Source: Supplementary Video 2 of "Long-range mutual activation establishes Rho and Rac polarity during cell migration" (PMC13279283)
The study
The authors use light-controlled proteins, mechanical perturbations and mathematical modelling to study how the GTPases Rac (front of a migrating cell) and Rho (back) are placed in different parts of a cell. Much of the work uses HL-60 cells, a human neutrophil-like line, that are initially unpolarized.

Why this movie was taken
It follows Rho signalling while Rac is switched on in one small region. The cells carry opto-PI3K (labelled Opto-Rac): blue light recruits PI3K to the lit membrane, and its lipid product PIP3 activates Rac there. The methods give a lit spot of about 2 µm radius and 90 s of illumination; the lit position is not labelled in the two frames seen. Blue on white is AnillinRBD, a biosensor that binds active Rho (preferentially RhoA); darker blue means more signal. Time-lapse confocal images of eight cells are shown in a 2 × 4 grid separated by dashed lines. The printed clock runs from 0 to 290 s; when the light comes on is not stated. Scale bar 10 µm.

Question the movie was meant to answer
Does the Rho biosensor signal change when Rac is activated locally, and if so, where in the cell and when?

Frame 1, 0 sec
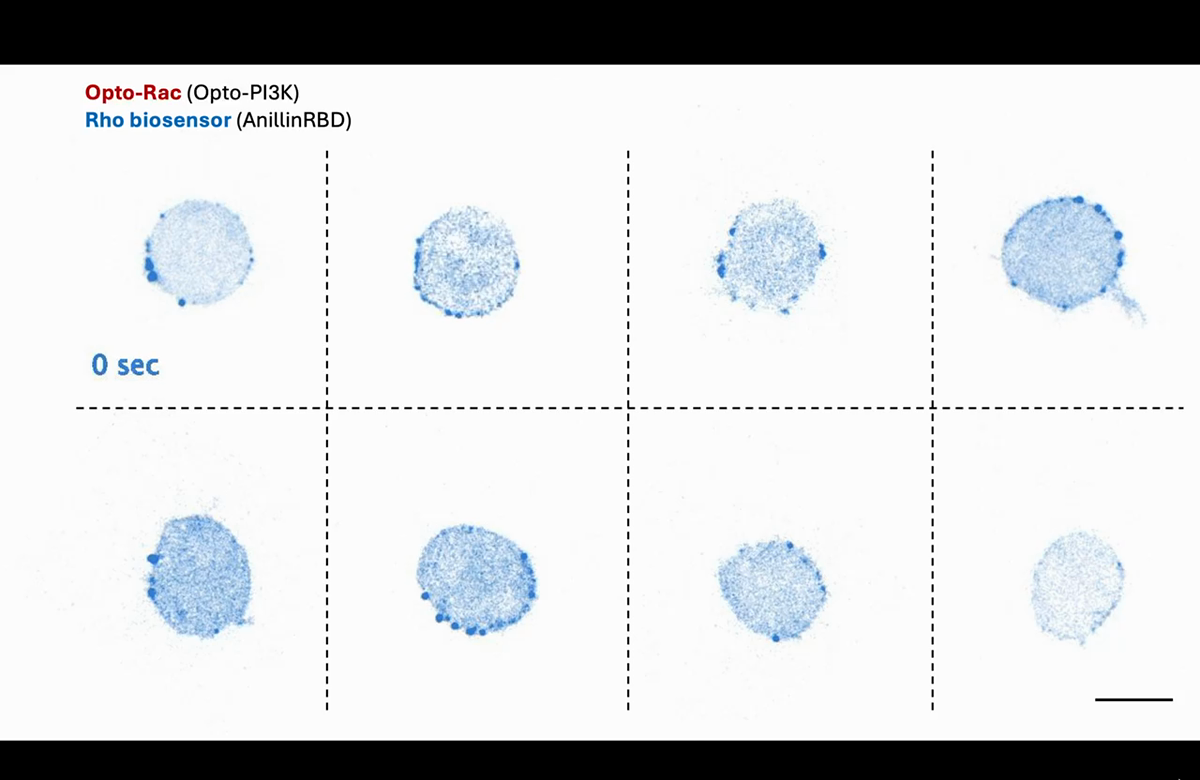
These HL-60 cells are neutrophil-like cells that crawl by splitting their cortex into two territories. At the front, Rac drives branched actin assembly that pushes the membrane out; at the back, Rho acts through ROCK and myosin II to contract the cortex. In other work the two programmes antagonise each other locally, yet a polarized cell must keep both active at once, so signals probably also pass between distant parts of the cell, for example through membrane tension. The experiment asks how Rho responds when PI3K is recruited to one small patch, where its PIP3 activates Rac. AnillinRBD reports the answer by binding GTP-loaded Rho, so recruited sensor should gather at the membrane while unbound sensor stays in the cytosol.

For now the cells are round to slightly oval, with no broad protrusion, as expected before polarization; one carries a thin, frayed strand, perhaps a retraction fibre. Most of the sensor is diffuse in the cell body, and its differing levels probably reflect expression. At the edge it collects in small puncta, which suggests patchy basal Rho activity, although sensor clusters or small membrane bulges could look similar. In several cells the puncta crowd one side, so the resting cortex is not perfectly uniform, and later changes must be judged against each cell's own starting pattern.

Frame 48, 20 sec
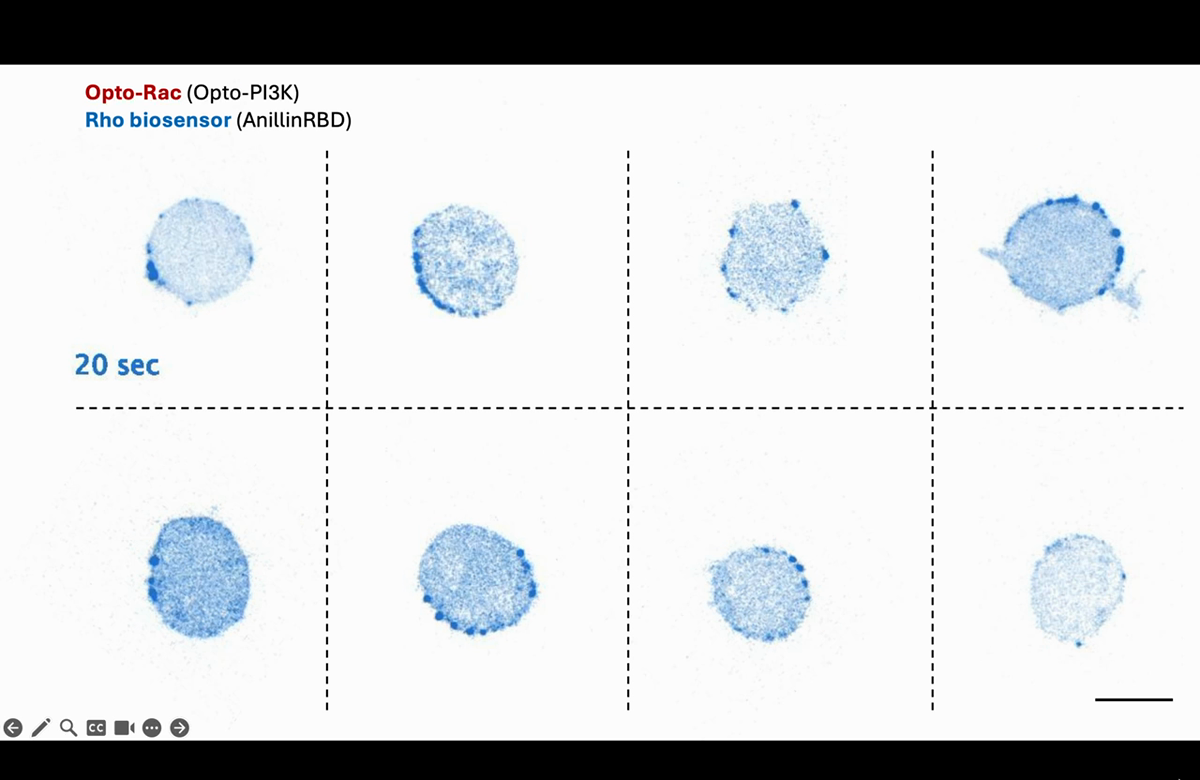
Active Rho is being redistributed along the cortex within 20 s, but the eight cells share no single pattern yet. In the second cell of the top row, AnillinRBD gathers into a nearly continuous band along the flank that already had most puncta, while the opposite edge loses its spot. The third cell below replaces scattered spots with a row along one side as its outline becomes smaller and rounder, which fits local Rho driving myosin contraction, though a focus shift could also shrink the profile. The last cell of the top row thickens its sensor-rich arc and extends a pale, pointed process from the opposite flank, while its older strand shortens and frays.

That opposition would fit a Rac-driven protrusion with Rho active elsewhere, but the lit spot and light onset are unknown. Other cells change little or only swap puncta, so spontaneous cortical turnover remains a fair explanation.

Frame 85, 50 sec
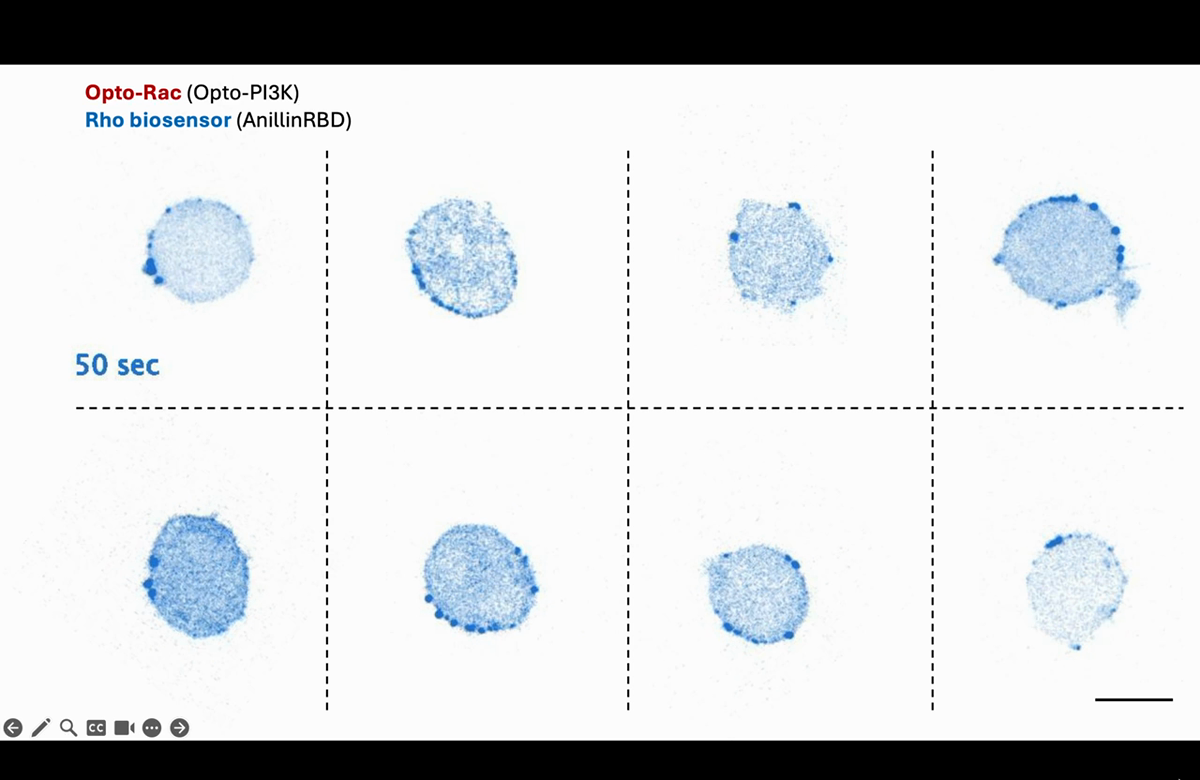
Active Rho keeps changing place on the cortex, but no cell has yet built a broad, lasting front, so these shifts still look like unstimulated turnover. In the last cell of the lower row, AnillinRBD builds a new cluster on the upper edge over about 20 s while the spot on its flank fades. The first cell above loses its isolated spots but keeps its flank cluster, whereas the second cell's near-continuous band breaks up into a thinner, beaded line as the cell elongates. Local feedback, with active Rho promoting its own activation until inhibitors catch up, could produce such patches.

The pointed process on the last upper cell has drawn back to a short tip carrying a sensor spot, which weakens my suggestion of a Rac-driven protrusion. The third lower cell likewise extends and withdraws a thin spike. Rho–myosin contraction could pull such processes in, though a retraction fibre recoiling or leaving focus would look similar.

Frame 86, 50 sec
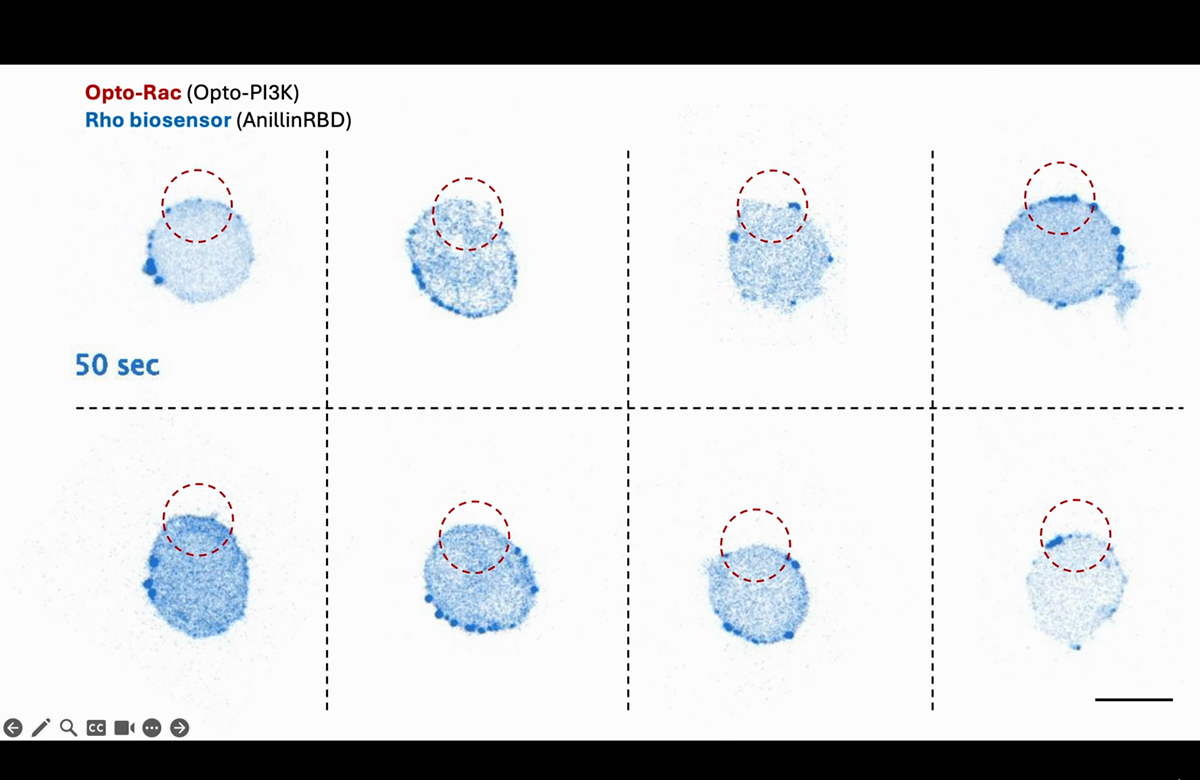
The cells have not changed: the clock still reads 50 s, and every AnillinRBD cluster is where it was. What is new is the marked target, a circle over the upper edge of each cell where light should recruit PI3K and its PIP3 should activate Rac, probably from about now. The circle is roughly twice as wide as the stated spot, so it probably marks the region rather than the exact lit area. The earlier Rho shifts and the pointed process are therefore most likely pre-stimulus behaviour.

The starting states differ usefully. The last cell of each row and the third upper cell have active Rho inside the target, so they can test whether Rac suppresses Rho locally. In the second cell of each row, Rho already concentrates away from the target, so opposition alone would prove nothing; only added signal there would suggest a long-range response.

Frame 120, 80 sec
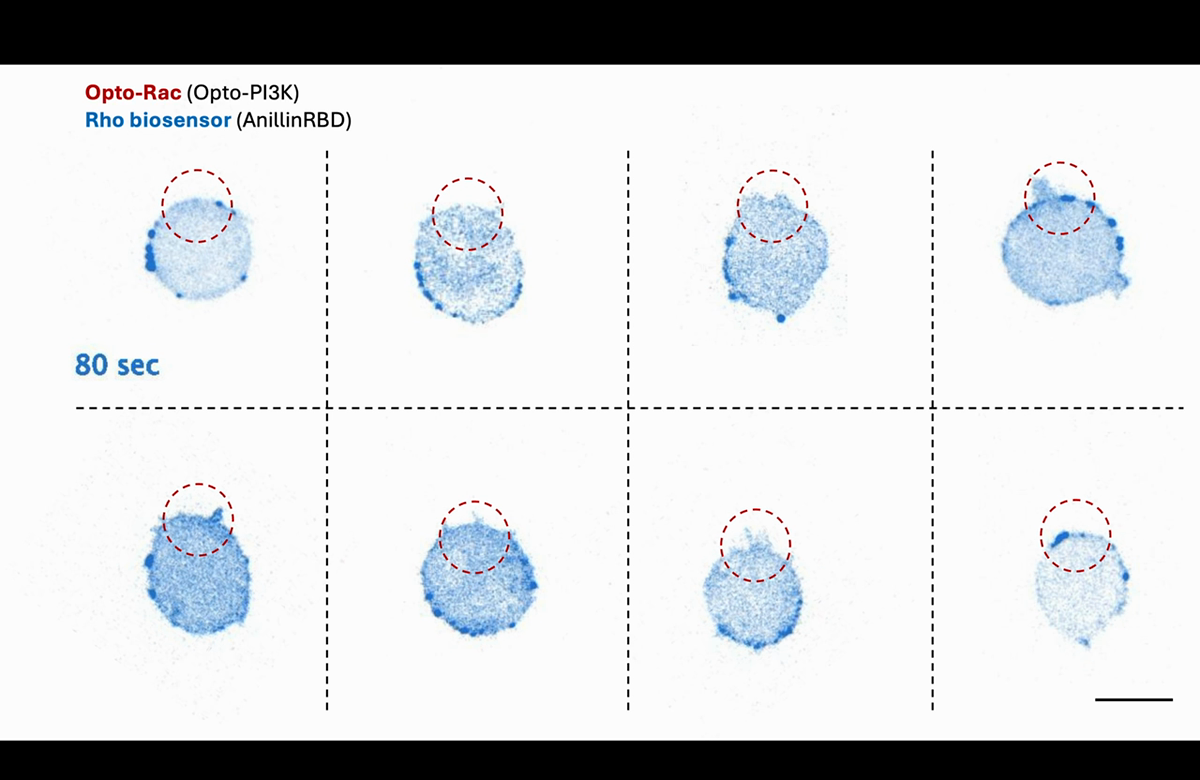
Rac is probably now driving actin assembly at the lit patch, because several cells push out membrane inside the target within 10–30 s of its marking. By 80 s the third lower cell carries a frayed, sensor-poor protrusion, the last upper cell throws out a ruffle, and the first and second lower cells raise small spikes. Such a delay suits PIP3 production, Rac activation and Arp2/3-driven branching.

Local loss of Rho is uneven. The third upper cell loses its AnillinRBD spot inside the target, the third lower cell loses the one at its margin, and the last upper cell's arc shortens to a compact spot at the ruffle's base, while the last lower cell keeps its cluster. Protrusion therefore does not require clearing Rho from the whole region, perhaps because the lit spot is smaller.

Away from the light, the third upper cell gains a flank band and a bright spot at the opposite pole, which hints at long-range Rho activation. The third lower cell's rear puncta crowd together too, but its rear Rho had already roughly doubled between 30 and 50 s, before the target appeared, so spontaneous turnover can produce a gain of this size.

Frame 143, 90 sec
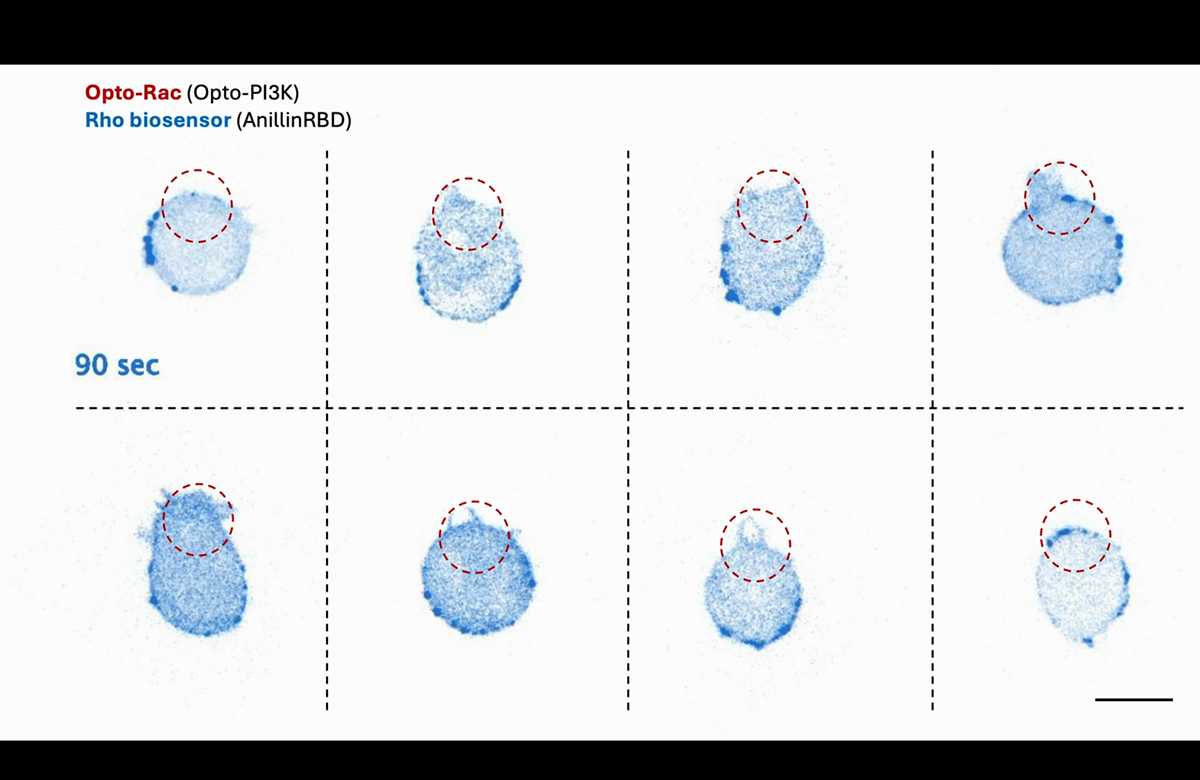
Rac-driven protrusion is becoming a real front, and active Rho is thinning out where it forms. The first lower cell turns its spikes into a broad, ruffled front and lengthens within about 20 s, and the second and third upper cells push their edges into the target; their new membrane carries no strong AnillinRBD clusters. Several panels run one image ahead of the printed clock, so times here are good to about 10 s. In the last cell of each row, where I noted Rho persisting, the upper one's shortened arc holds as a spot beside its growing ruffle, and the lower one's cluster begins to thin. The first upper cell also loses its spot at the target's edge. This supports local antagonism, although stretching or ruffling membrane could also disperse clusters.

Farther back, the second upper cell thickens its Rho band on one rear flank, the third enlarges a rear-side cluster, and the last lower cell lines one flank with new sensor, as a long-range signal, perhaps tension, would predict. However, the first cell of each row mostly trades distant spots, and the second lower cell does not change behind, so that response is not yet general.

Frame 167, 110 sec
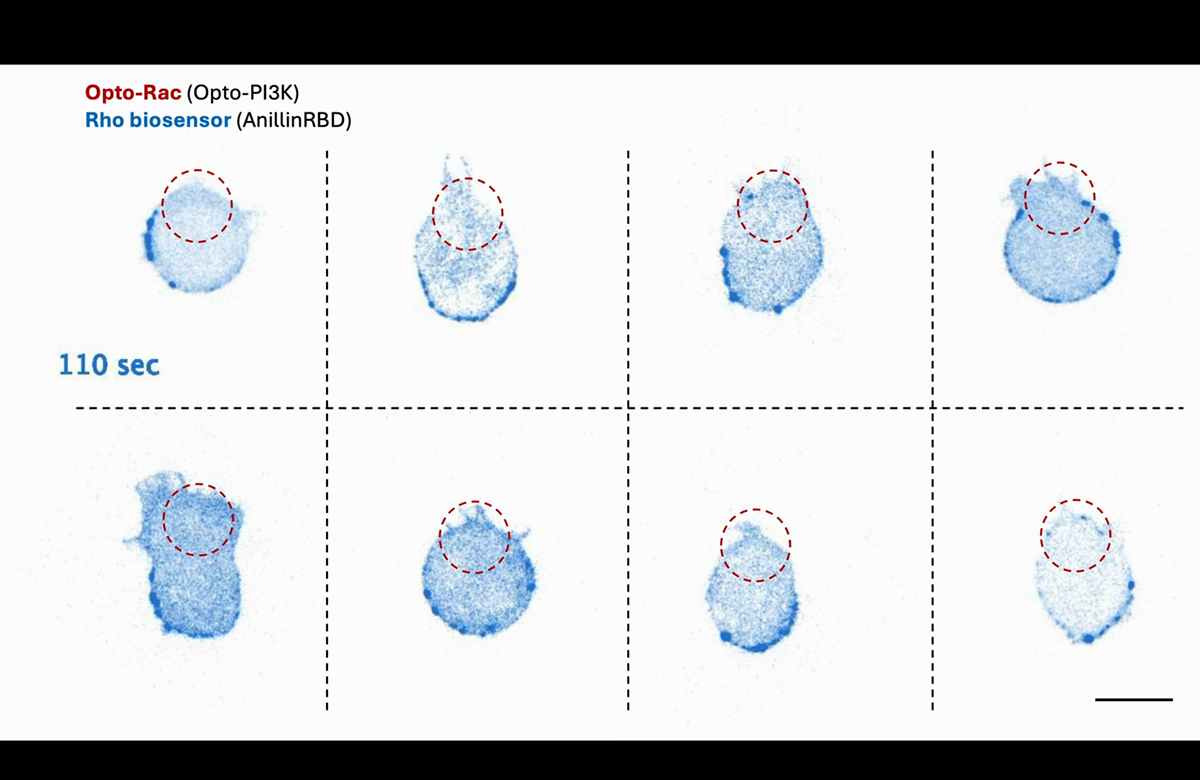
The cells are now becoming polarized, with Rac-driven membrane at one end and active Rho gathering at the other. At the front, the second upper cell pushes a pointed protrusion beyond the target, and the first lower cell spreads a ruffled front that drifts past its margin, so Rac–actin activity probably feeds itself outside the lit patch. The last lower cell breaks its target cluster into faint specks, strengthening the case for local antagonism, although the third upper cell gains small puncta at its front.

At the back, AnillinRBD lines the rear pole of the second upper cell more continuously, brightens at the rear tip of the last lower cell and merges along the rear of the third lower cell. The first lower cell gains a band on one rear flank as a waist forms behind its front, and the first upper cell begins to bead along its previously quiet rear pole. Rear gain in several cells favours a long-range signal, perhaps tension, over random turnover, but the second lower cell barely changes behind.

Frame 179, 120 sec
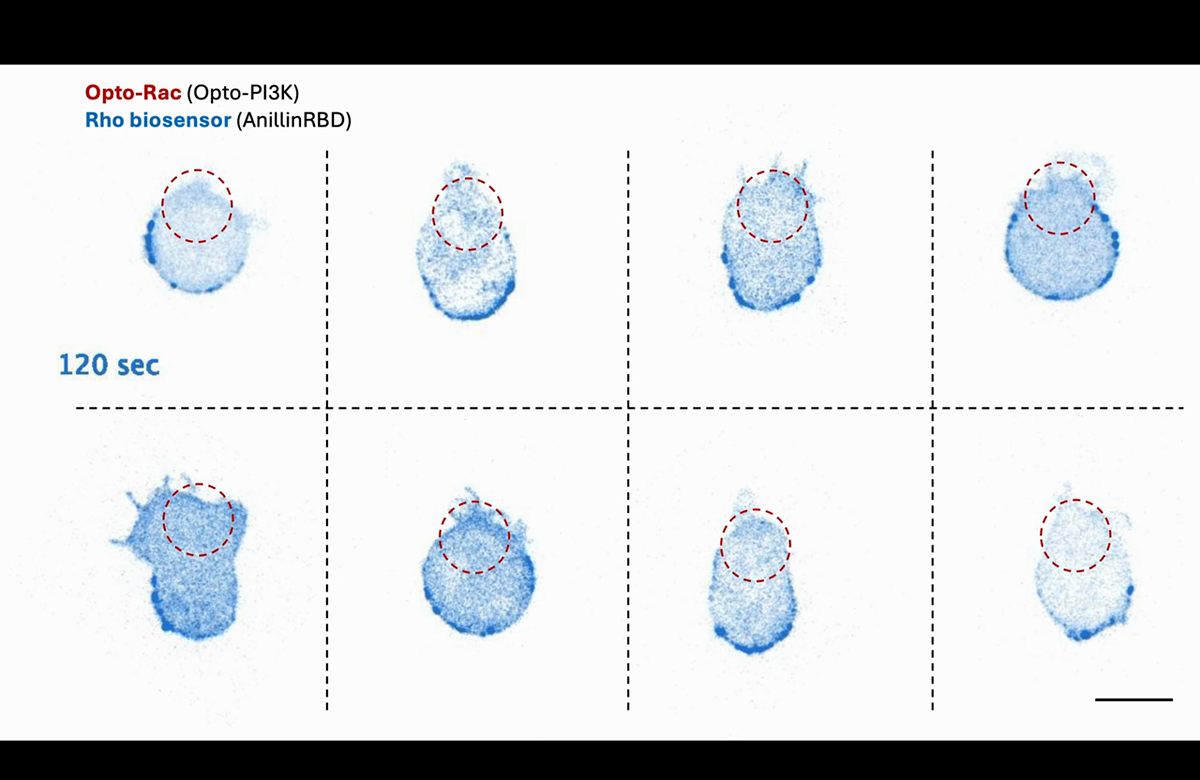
The cells are consolidating two cortical territories, with Rac-driven membrane free of strong Rho clusters at the front and an increasingly continuous Rho cap at the rear. The third upper cell loses the front puncta I counted against local antagonism and sends spikes past the target, so those puncta were short-lived. The last lower cell also clears its remaining specks there, and the third lower cell extends a pale lobe beyond the target.

At the rear, AnillinRBD thickens into a cap in the second upper cell, joins separate clusters in the third and lines the rear pole of the third lower cell, whose body narrows, consistent with Rho–myosin contraction. The first upper cell's rear beads persist and strengthen slightly, while the second lower cell still changes little behind. These caps lie roughly 10 µm or more from the light. Membrane tension equilibrates within seconds in some cell types but fails to spread in others (PMC11580022), and a diffusing cytosolic factor could probably also cover that distance in time, so timing alone cannot identify the messenger.

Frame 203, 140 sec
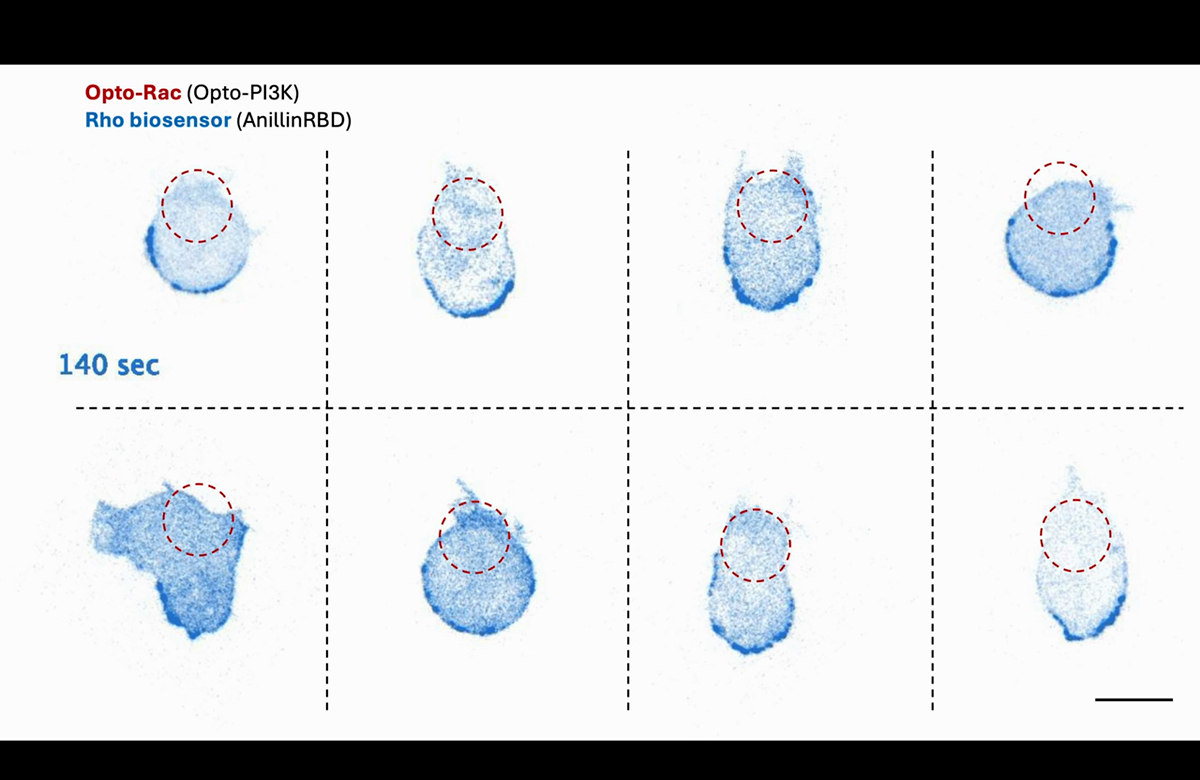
The Rho-rich rears are maturing into contractile tails. In the last lower cell, AnillinRBD forms a continuous band from one rear flank to the tapered tip. The first lower cell also draws its rear to a point, and the second upper and third lower cells develop a waist behind the front. These shapes fit Rho–ROCK–myosin contraction squeezing the rear, though myosin is not imaged. The first upper cell joins its rear beads into a line, so distant Rho gain is becoming more general; the second lower cell still changes little.

Fronts are less tied to the light. The first lower cell throws a broad lobe sideways by about 3.5 µm within about 10 s, while its edge inside the target stays concave. The last upper cell loses its ruffle and flattens there, yet its flank and rear Rho become more continuous. Rear Rho therefore does not need a visibly growing protrusion at every moment; it may persist through its own feedback or lingering tension.

